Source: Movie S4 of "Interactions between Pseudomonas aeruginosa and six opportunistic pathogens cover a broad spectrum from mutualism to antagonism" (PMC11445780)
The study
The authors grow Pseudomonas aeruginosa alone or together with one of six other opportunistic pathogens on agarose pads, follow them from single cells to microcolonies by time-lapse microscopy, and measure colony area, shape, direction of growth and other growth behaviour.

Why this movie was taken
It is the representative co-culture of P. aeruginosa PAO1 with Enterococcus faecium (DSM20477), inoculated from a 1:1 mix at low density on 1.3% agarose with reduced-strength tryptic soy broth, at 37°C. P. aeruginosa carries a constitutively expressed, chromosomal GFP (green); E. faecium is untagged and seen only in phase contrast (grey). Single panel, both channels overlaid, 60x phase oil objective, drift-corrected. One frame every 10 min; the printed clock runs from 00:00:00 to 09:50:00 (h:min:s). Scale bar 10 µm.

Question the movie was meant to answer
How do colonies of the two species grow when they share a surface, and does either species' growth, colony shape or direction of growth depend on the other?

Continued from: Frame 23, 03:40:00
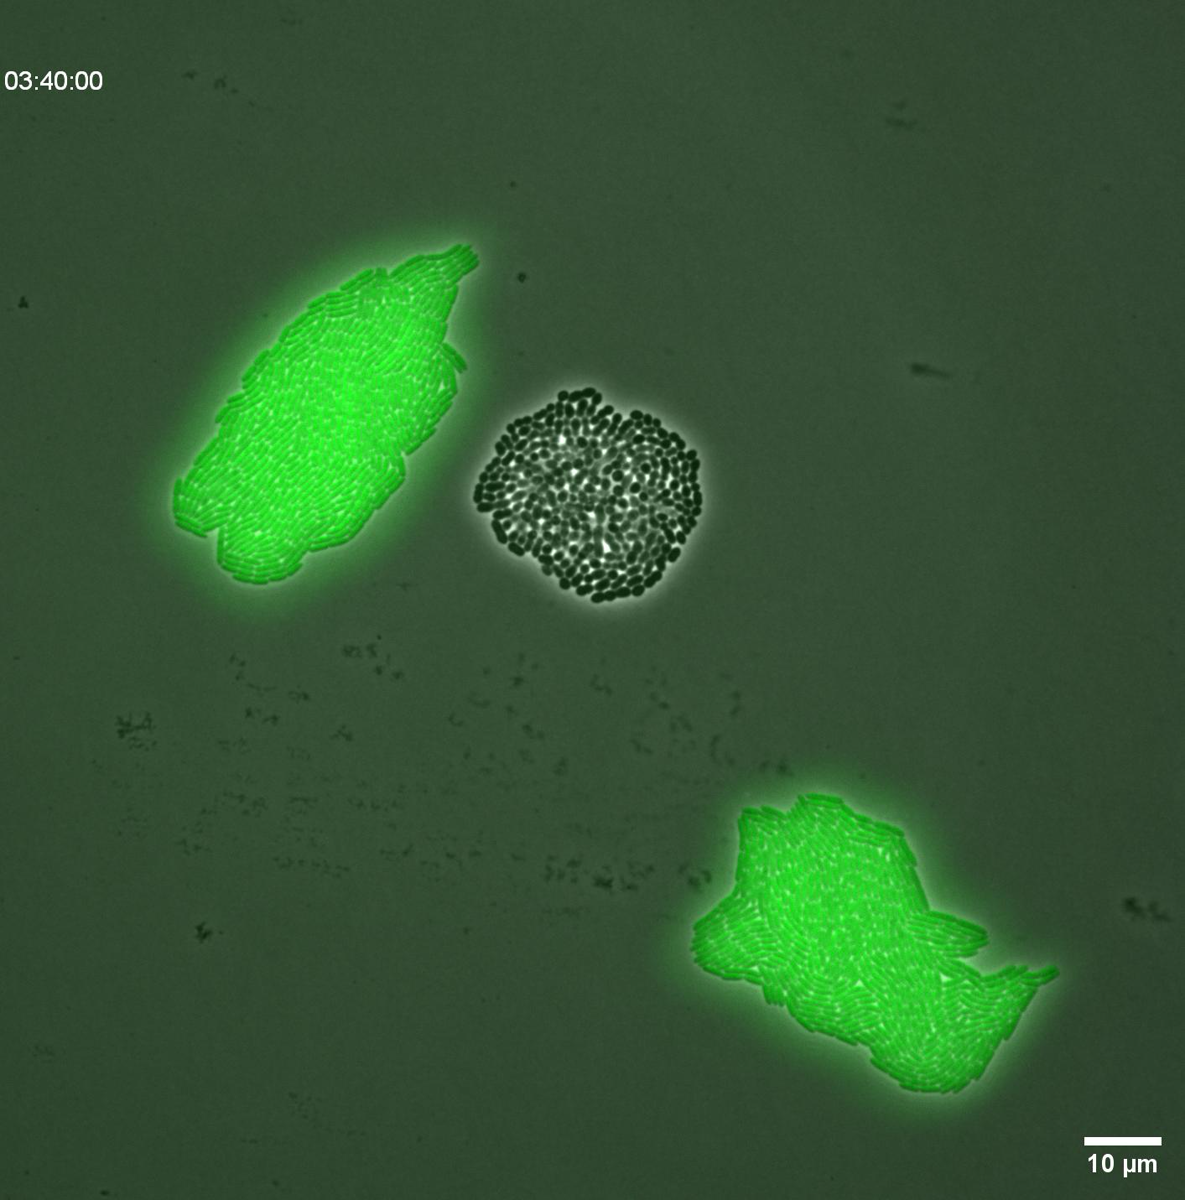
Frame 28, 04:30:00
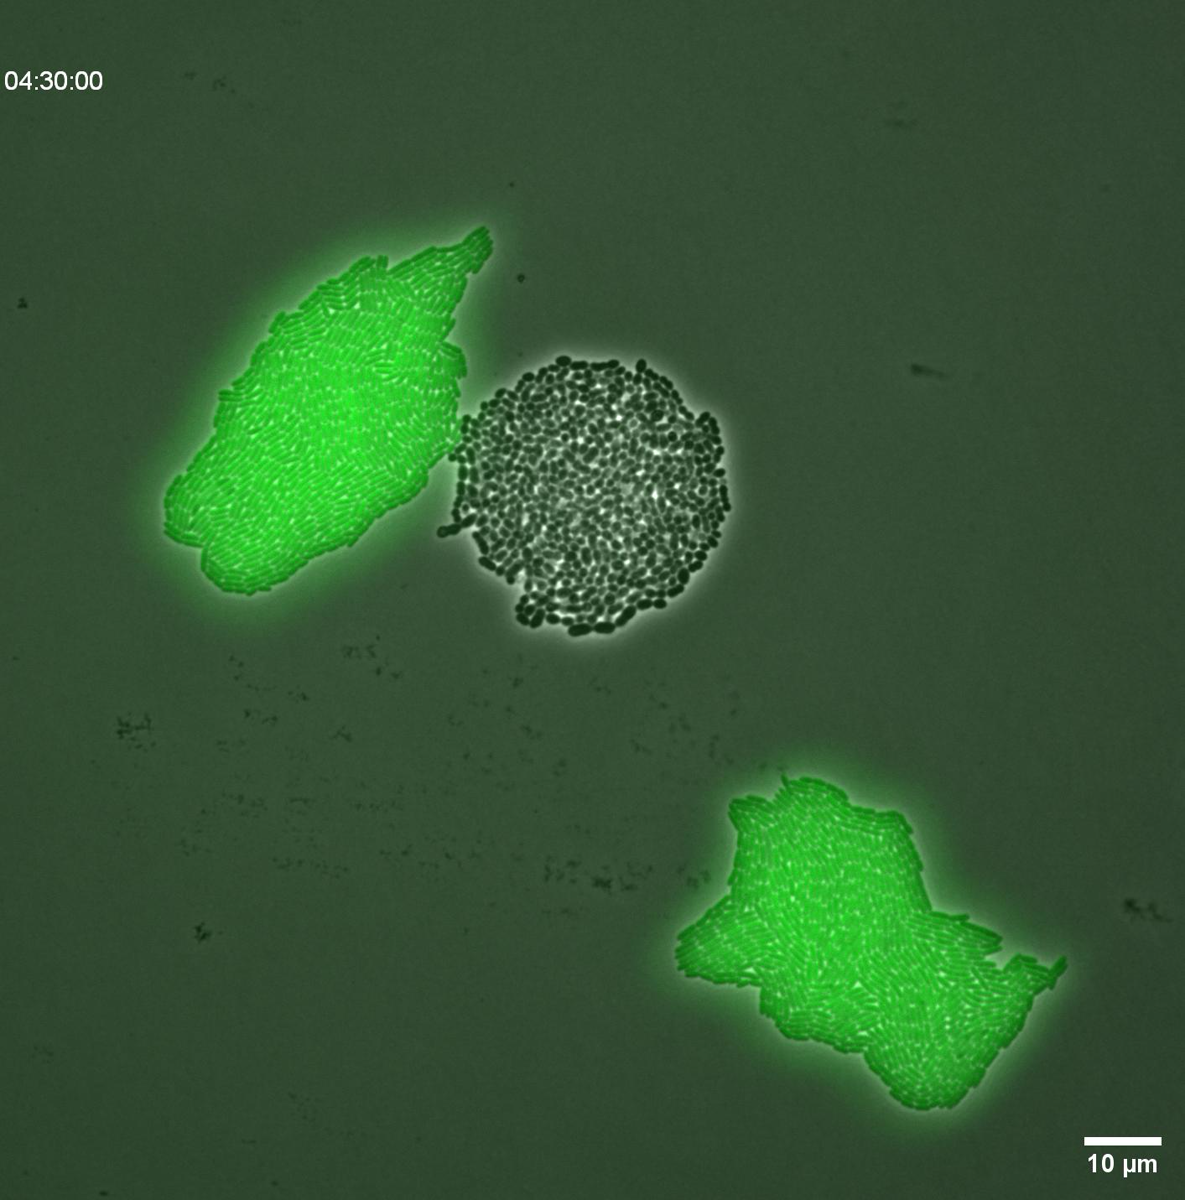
Both P. aeruginosa colonies slowed abruptly, and E. faecium has now made first contact with the near one. Their spreading fell from about 18% to about 2% per 10 minutes within 20 minutes of 03:40, so over 50 minutes each expanded only about 1.2-fold, against about 1.5-fold for E. faecium. The far colony slowed in the same frames as the near one, before contact, so touching cannot be the cause. Similar breaks occur, at other times, in this study's co-cultures with Burkholderia cenocepacia, Staphylococcus aureus and E. coli, so the slowdown is not peculiar to E. faecium. Shared depletion of oxygen or a preferred nutrient is plausible, as is a diffusible product, which could reach both colonies; rods may also be getting shorter or starting to stack.

E. faecium pushed outward in nearly all directions by 3 to 5 µm, becoming almost circular, while the P. aeruginosa flank also bulged toward it, closing the gap. The border shows no clear mixing or dent yet. One short E. faecium file sticks out beside the contact, probably sister cells still joined. Tightly packed, paler interior cells inside a darker rim fit continued crowding, though layering remains uncertain.

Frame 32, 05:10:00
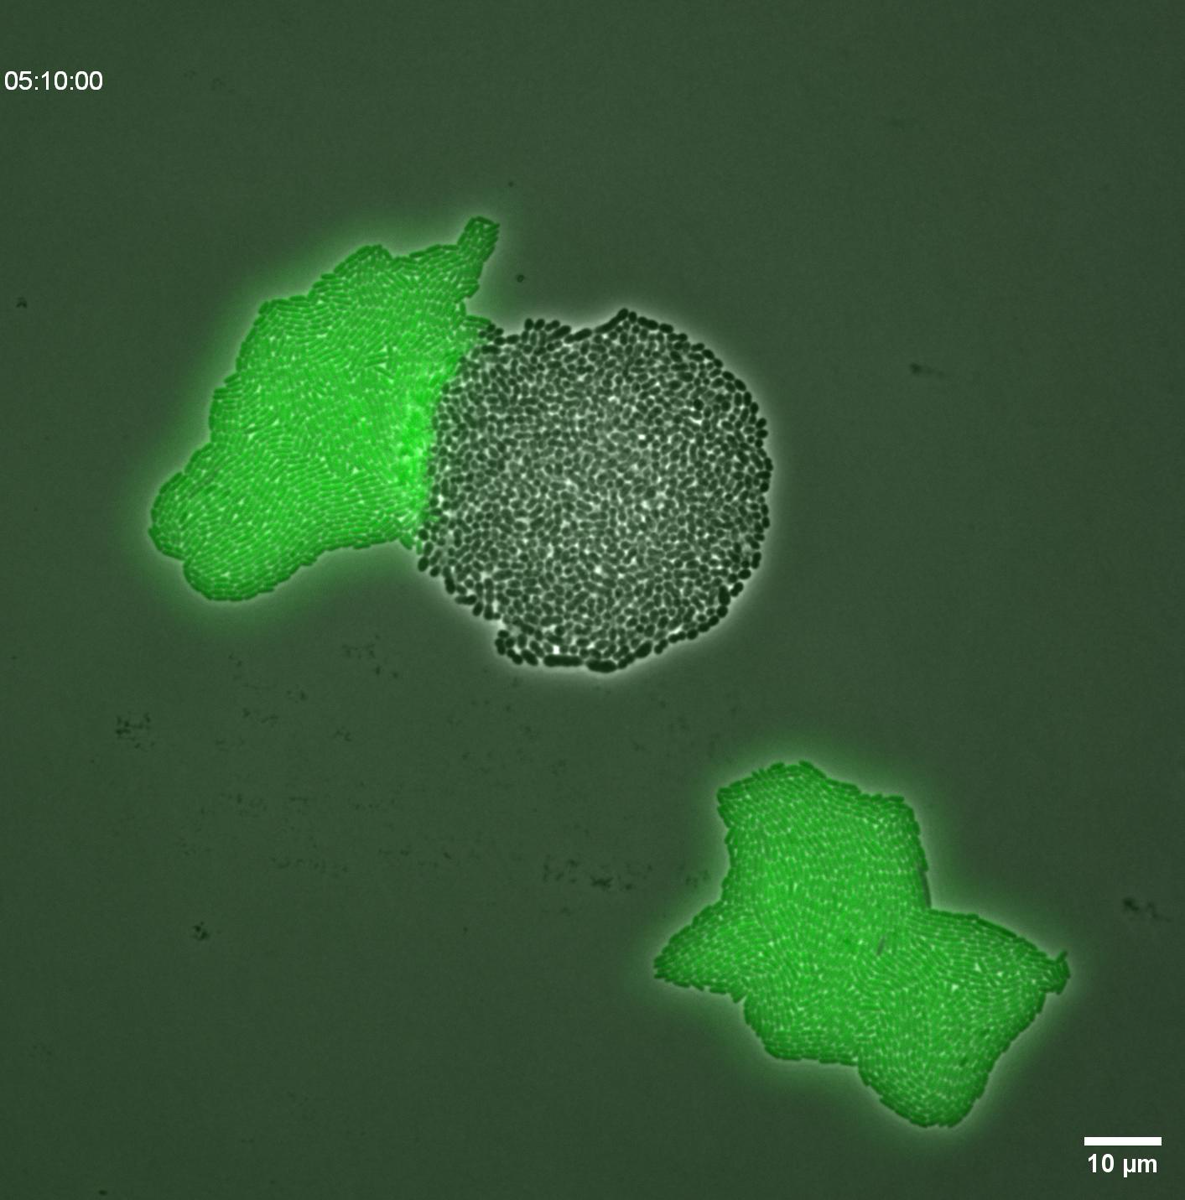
Contact has become a mechanical contest, and E. faecium is pressing the near P. aeruginosa colony inward. The E. faecium footprint grew about 1.6-fold in 40 minutes, while the untouched far P. aeruginosa colony managed about 1.2-fold. The far colony's spreading recovered a little, to 4 to 5% per 10 minutes, while the gaps between its rod ends became up to 20% denser, so rods are probably still dividing but into shorter cells. E. faecium advanced 3 to 4 µm at the border against 5 to 6 µm on its free sides, as expected if rods resist its growth. The once convex P. aeruginosa flank is now concave, and rods have filled in around both ends of the contact.

From about 05:00, a patchy band of brighter GFP built up along this border. Because GFP is constitutive, the band probably marks squeezed rods tilting upright or stacking, not induction; colliding E. coli colonies also form a second layer where they meet [PMC4208374]. Blurred signal among the outermost E. faecium cells suggests slight overlap, but no deep mixing.

E. faecium interior cells now resolve individually almost throughout, and the colony has spread faster since 04:00, so cells lifted earlier have probably settled back into a flatter layer.

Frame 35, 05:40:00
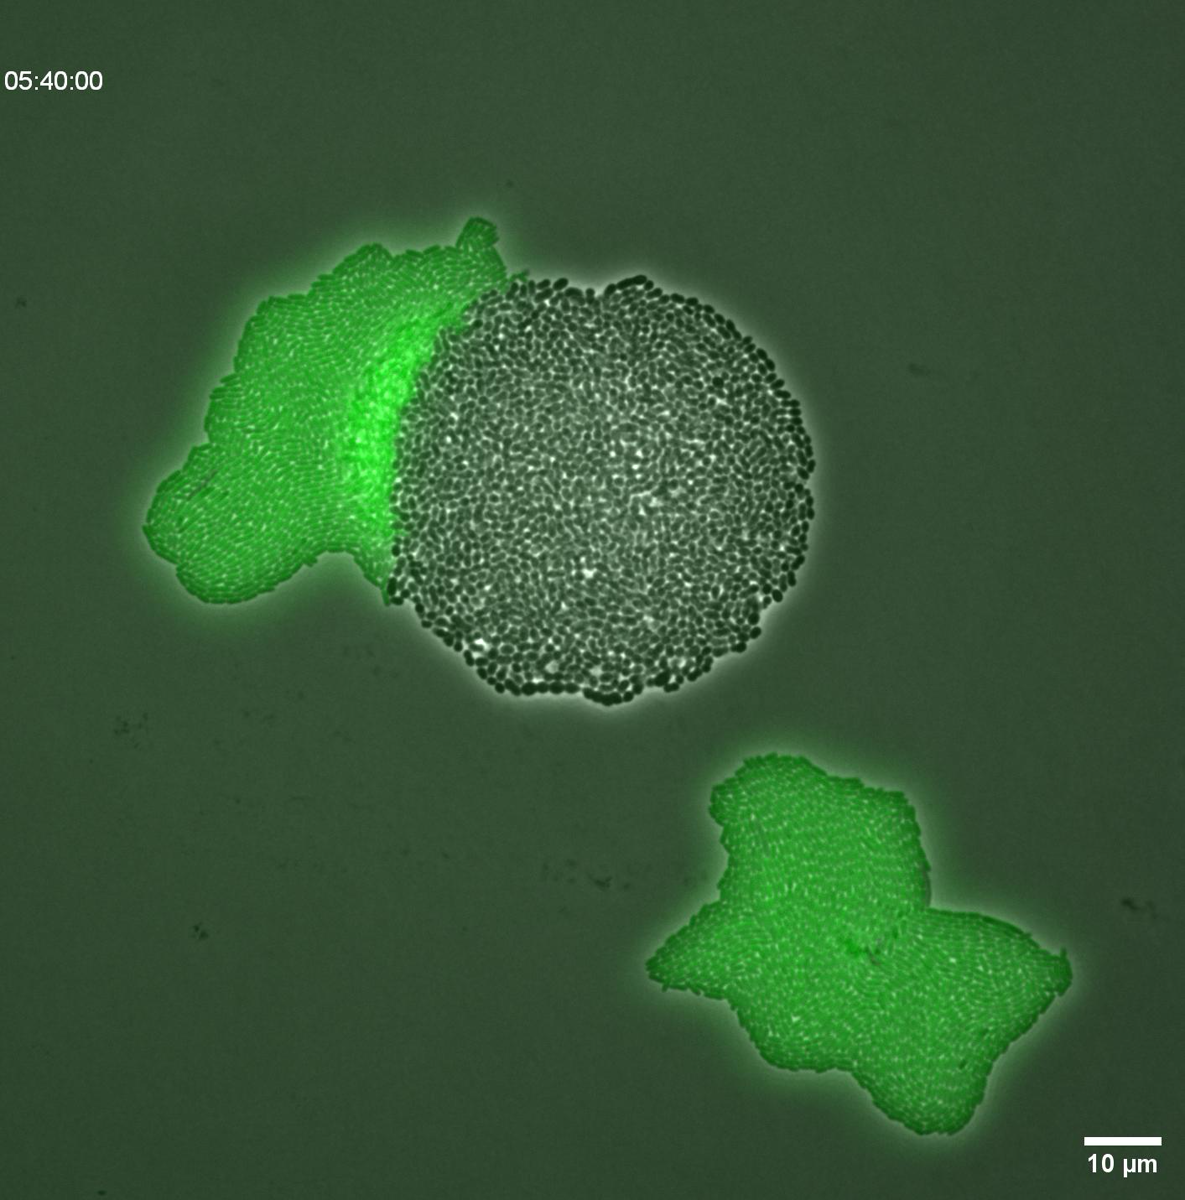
E. faecium is now taking surface from the near P. aeruginosa colony. Its footprint grew about 1.45-fold in 30 minutes, and its border advanced 4 to 5 µm, almost as far as its free edges, so the rods now offer little resistance. The opposite P. aeruginosa margin moved less than 1 µm and the colony's footprint shrank by about a twentieth, so the colony is neither sliding away nor growing fast enough to replace the lost surface. The displaced rods probably go upward: the bright GFP band has thickened to a continuous crescent about 7 µm wide that retreats with the border, and single rods within it no longer resolve. Some rods also trail as thin wedges around both ends of the contact.

The untouched far colony expanded only about 1.07-fold, so slow P. aeruginosa spreading is still independent of contact, whereas the loss of footprint is specific to it. Near the far colony's centre, a patch of rods has turned phase-dark and about 1.3 times brighter in GFP, the same look as the border crescent, so crowding within one colony can probably lift rods too. The boundary shows no deep mixing and no obvious lysis.

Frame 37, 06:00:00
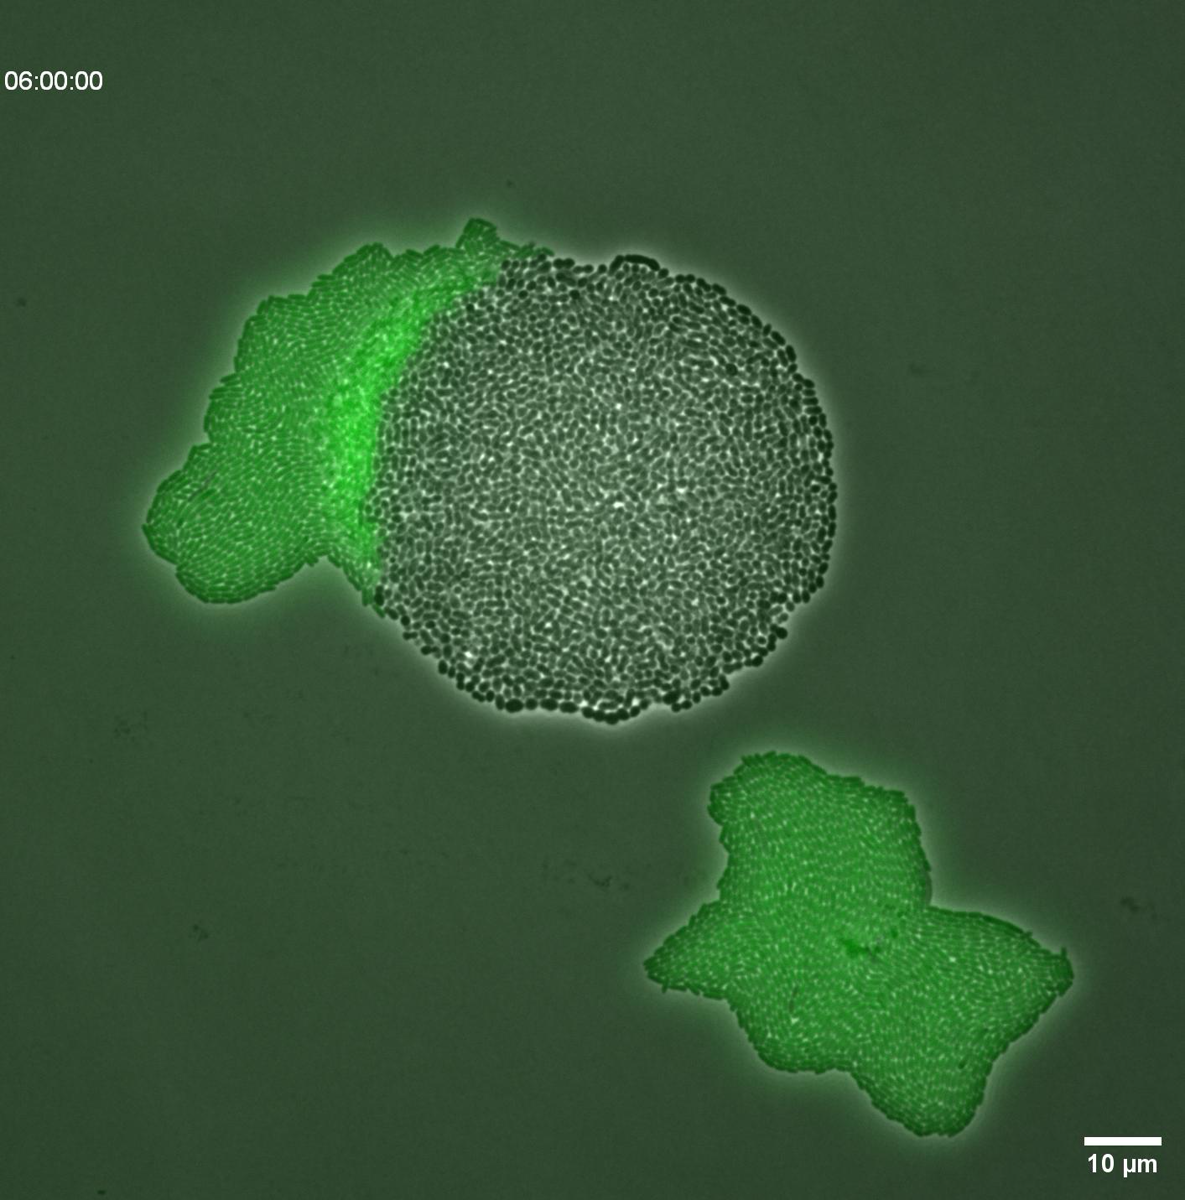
The two P. aeruginosa colonies have almost stopped spreading, so the contest is now between an E. faecium colony that is still expanding and a nearly static sheet of rods. The E. faecium footprint grew about 1.2-fold in 20 minutes, somewhat slower than before. Its border advanced about 2.5 µm and its free edges 2.5 to 3 µm, so the slowing is general rather than due to resistance from the rods, and probably reflects crowding or nutrient depletion.

The outer margin of the near P. aeruginosa colony stayed put, so its footprint shrank again, by about 7%. The bright GFP crescent moved back with the border at similar width while the flat sheet behind it narrowed, suggesting that new rods are lifted into the layered zone as the front arrives. At the upper end, a few rods trail further along the E. faecium rim.

GFP fell by nearly a quarter in both P. aeruginosa colonies, touching or not, mostly in the last 10 minutes. The faint signal over E. faecium did not fall, so a dimmer lamp is unlikely. Bleaching without replacement, or quenching by acid, could explain the loss; it is no evidence of contact killing.

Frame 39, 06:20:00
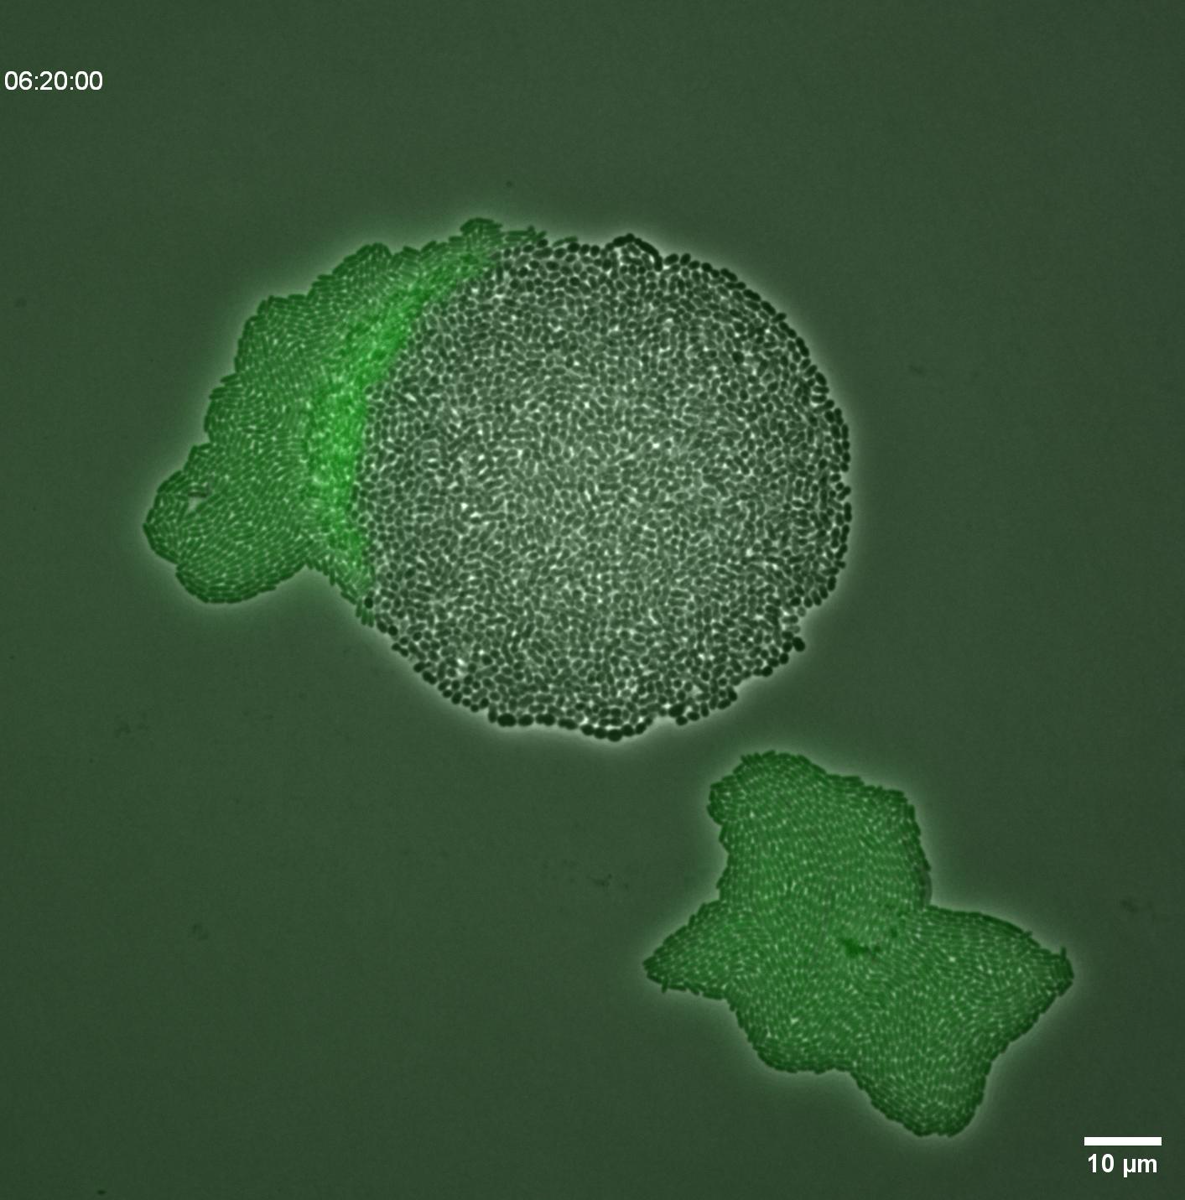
E. faecium still expands by pushing into a P. aeruginosa colony that no longer grows outward. Its footprint increased about 1.13-fold in 20 minutes, continuing to slow, and it advanced about 2 µm both at the border and on its free sides. The rods therefore offer no obvious extra resistance, as expected if they have stopped generating growth pressure. The far colony's outline is essentially unchanged, so this arrest does not require contact. E. faecium alone is narrowing the gap between them.

The near colony's outer margin stays fixed while the GFP crescent shifts back at similar width, leaving a thinner flat sheet. This again favours local lifting over sliding. At the upper end, a few rods trail further along the E. faecium rim. A small hole opened in the lower lobe, away from the border, probably from rods shifting or being lost.

GFP is now collapsing in both colonies, losing about 40% in 20 minutes. With spreading stopped, dilution by growth cannot explain this. Arrested P. aeruginosa in the companion movies with B. cenocepacia and S. aureus fades more slowly although imaged twice as often, so bleaching alone is doubtful. Acidification by E. faecium, quenching GFP inside the rods, is a good candidate but untested.

